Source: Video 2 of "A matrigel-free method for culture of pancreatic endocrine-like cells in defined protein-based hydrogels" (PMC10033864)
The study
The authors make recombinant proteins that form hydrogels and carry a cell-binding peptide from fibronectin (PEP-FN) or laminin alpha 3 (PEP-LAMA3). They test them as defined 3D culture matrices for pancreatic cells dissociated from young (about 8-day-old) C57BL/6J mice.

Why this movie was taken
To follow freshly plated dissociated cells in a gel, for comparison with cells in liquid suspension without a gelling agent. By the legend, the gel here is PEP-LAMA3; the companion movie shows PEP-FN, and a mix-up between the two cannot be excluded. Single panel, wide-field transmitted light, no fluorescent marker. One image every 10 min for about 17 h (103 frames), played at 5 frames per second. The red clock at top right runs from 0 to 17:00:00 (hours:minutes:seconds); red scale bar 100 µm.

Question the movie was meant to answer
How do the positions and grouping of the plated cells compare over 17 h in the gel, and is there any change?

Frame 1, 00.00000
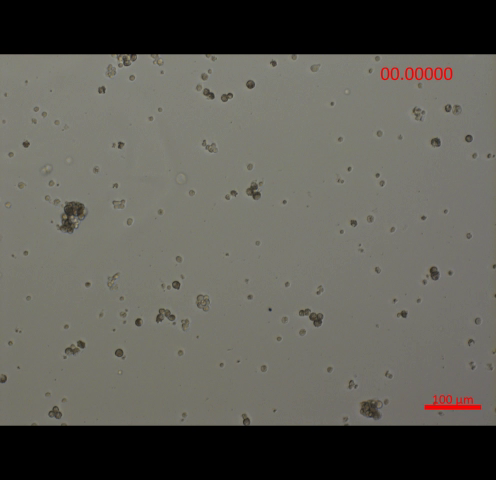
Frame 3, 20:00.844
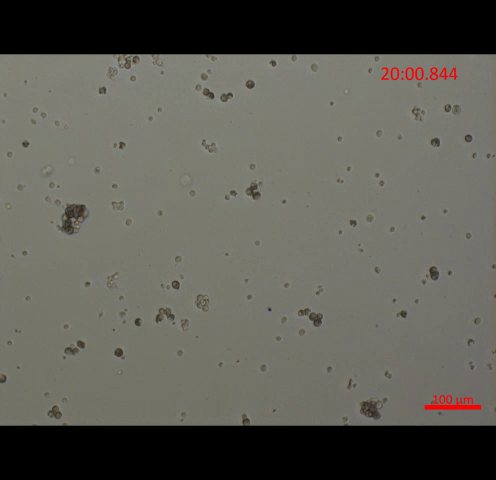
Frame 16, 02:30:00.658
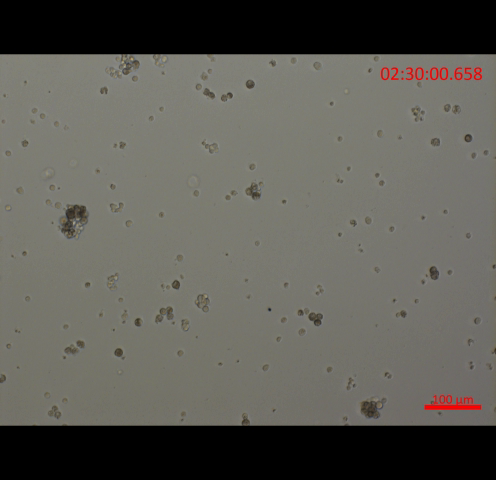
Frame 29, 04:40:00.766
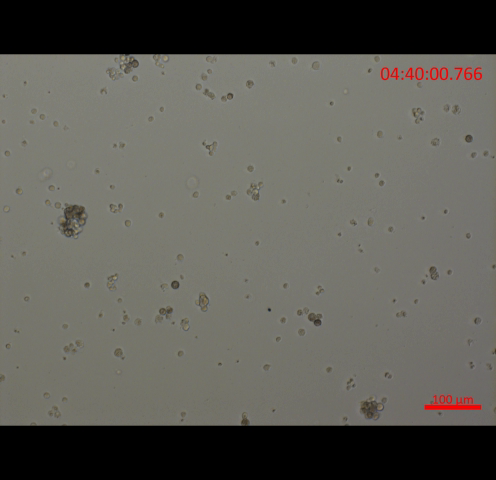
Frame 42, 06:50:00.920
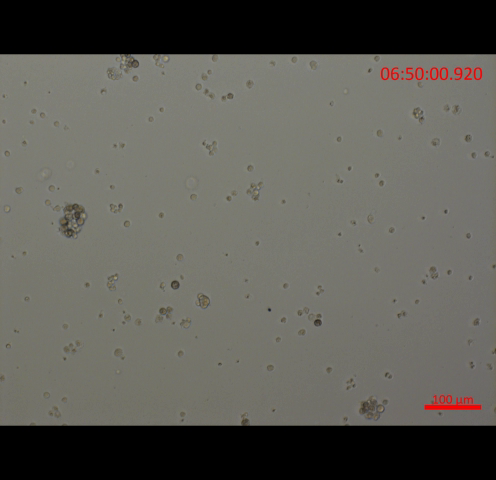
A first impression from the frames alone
A grape-like group loses its internal borders, rounds, elongates into a bean, becomes two-lobed and ends as a smooth oval with a small cell still attached. Frames: separate round outlines merge into a narrow bright body by frame 29. The body is broad and smooth by about frame 55, bean-shaped with two lobes at frames 68-81, and oval from about frame 94. Its contrast stays crisp while many neighbours go pale. Knowledge: cadherin adhesion with actomyosin tension compacts aggregates and hides cell borders. Inference: this may be a live microaggregate compacting without long-range migration. The loss of borders also allows cell-in-cell entry (entosis), fusion, or swelling of one cell that hides the others. The repeated relengthening fits none of these simply and suggests active remodelling or rotation. It is the best candidate here for early organoid-like behaviour.

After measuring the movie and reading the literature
One cell clump smooths and reshapes in gel
In a gel said to stop pancreatic cells from aggregating or moving, one clump out of about 15 already present at plating became a smooth compact body over 17 hours, left two fading cells outside, and once stretched within about 40 minutes before partly rounding again.

Freshly dissociated pancreatic cells were embedded in a protein gel to ask whether they find each other again. Most stay where they were plated and many turn pale. One clump of the 15 I examined behaves as the first reader described. Why it does so cannot be tested here: there is no label for nuclei, membranes or viability.

At the start it is a bunch of about seven or eight round cells, 30 µm across. Between about 2.7 and 5.8 h the outlines vanish and a lower cell is drawn in. The group shrinks from 631 to 525 µm²; two cells stay outside and fade. Between frames 64 and 68 the smooth body lengthens from about 27 to 34 µm and narrows from 23 to 20 µm at nearly constant area, showing two lobes. It then partly rounds over about five hours (aspect ratio 1.7 to 1.38). Drift is under one pixel.

I read this as compaction in place of a living clump (about 60%). Constant area argues against swelling. The gel's own rheology allows slow local reshaping (inference). Adhesion and contractility as the cause are untested. Several results hold the claim down. Counted with its satellites, the group does not gain solidity (0.939 to 0.886), another clump gains more (0.819 to 0.924) without looking smooth, and area loss is common among fading clumps. A test for rotation failed, and the long axis swings by almost 50° around the second event, so turning may contribute. That event could also be rearrangement or a division inside the group. Fusion and cell-in-cell entry are not excluded.

It does not repeat: 0 of 15 clumps in the fibronectin gel and none in 13 late fields of the suspension movie, where compaction should be easier.

The paper uses the movie to say the gels prevent aggregation or movement, and infers that colonies arise from growth. None of its six figures follows a clump over time. Cells passed a 40 µm mesh, so clumps were to be expected. For this clump, 'no movement' is too strong; 'no joining at a distance' stands. The day-7 smooth rings look similar, but nothing links them, and overlapping authors showed that a surviving cluster usually yields a colony from one cell. Spheroid compaction is well described. This is one instance of known behaviour and a small caution. Following labelled clumps to day 7 would settle it.

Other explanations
1. Rotation or change of view of cells that remain separate, about 20%. For: long axis swings from about +22° to -26° over frames 61-66. Against: scallops never return; satellites look stationary by eye. My numeric satellite test failed (peak stuck at the window edge), so rotation is not excluded.

2. One cell swelling over the others, or swelling death, about 7%. Against: body area flat or falling; dark neighbours that fade also shrink. For: no viability marker.

3. Fusion or cell-in-cell entry, about 8%. For: bright round internal spots at frames 55-103. Against: no vacuole rim resolved, and a two-lobed waist. Not excluded.

4. Division as cause of the frames 64-68 event only, about 25%. For: fast elongation to two lobes. Against: the body is about four times the area of a 12-13 µm neighbour, and no chromosomes are visible.

5. Focus, drift or compression artefact, under 3%; focus alone would not move the outline this way, but no focal series exists.

(The remaining few per cent: mixtures.)

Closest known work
Nearest: PMC6361217 (passages opened): spheroid formation in mammary lines divided into aggregation, compaction and growth; E-cadherin and actin drive the first two. Same: an aggregate shrinks and smooths over hours. Differs: cell lines, non-adhesive wells, large aggregates.

PMC11016848 (passages opened): overlapping authors; adult mouse ductal clusters of about 8 cells survive dissociation and form colonies; only 9.4% of colonies were mosaic, so one cell usually makes the colony. Same: small clumps persist. Differs: sorted adult clusters, other gels, no early live compaction in the passages read. It speaks against polyclonal colonies from clumps.

PMC10031308 (passages opened): says cells in methylcellulose medium 'cannot move and aggregate'; human cells; compaction not described in the passages read.

PMC10033864 (source, opened).

Left as new: one live example of smoothing and reshaping of a pre-existing primary pancreatic clump in this defined gel. Greggio 2013 and Jin 2013 did not come up in my searches and were not read; PMC6023212 and PMC12807866 were seen only in search.

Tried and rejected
- Simple thresholds (16, 22, 28): late shape depends on inclusion of satellites; body mask used instead.
- Interior Laplacian texture for border loss: no clear trend.
- Solidity as detector across objects: not specific at frame 1; per-clump tracking gives no net rise for the whole target and a larger rise for another clump.
- 'Only the target stays crisp': rejected.
- Satellite position test for rotation: failed, peak at window edge.
- Swelling: not supported by area.
- 'Repeated relengthening': narrowed to one event of a compact body (frames 64-68); frames 28-31 are a looser chain.

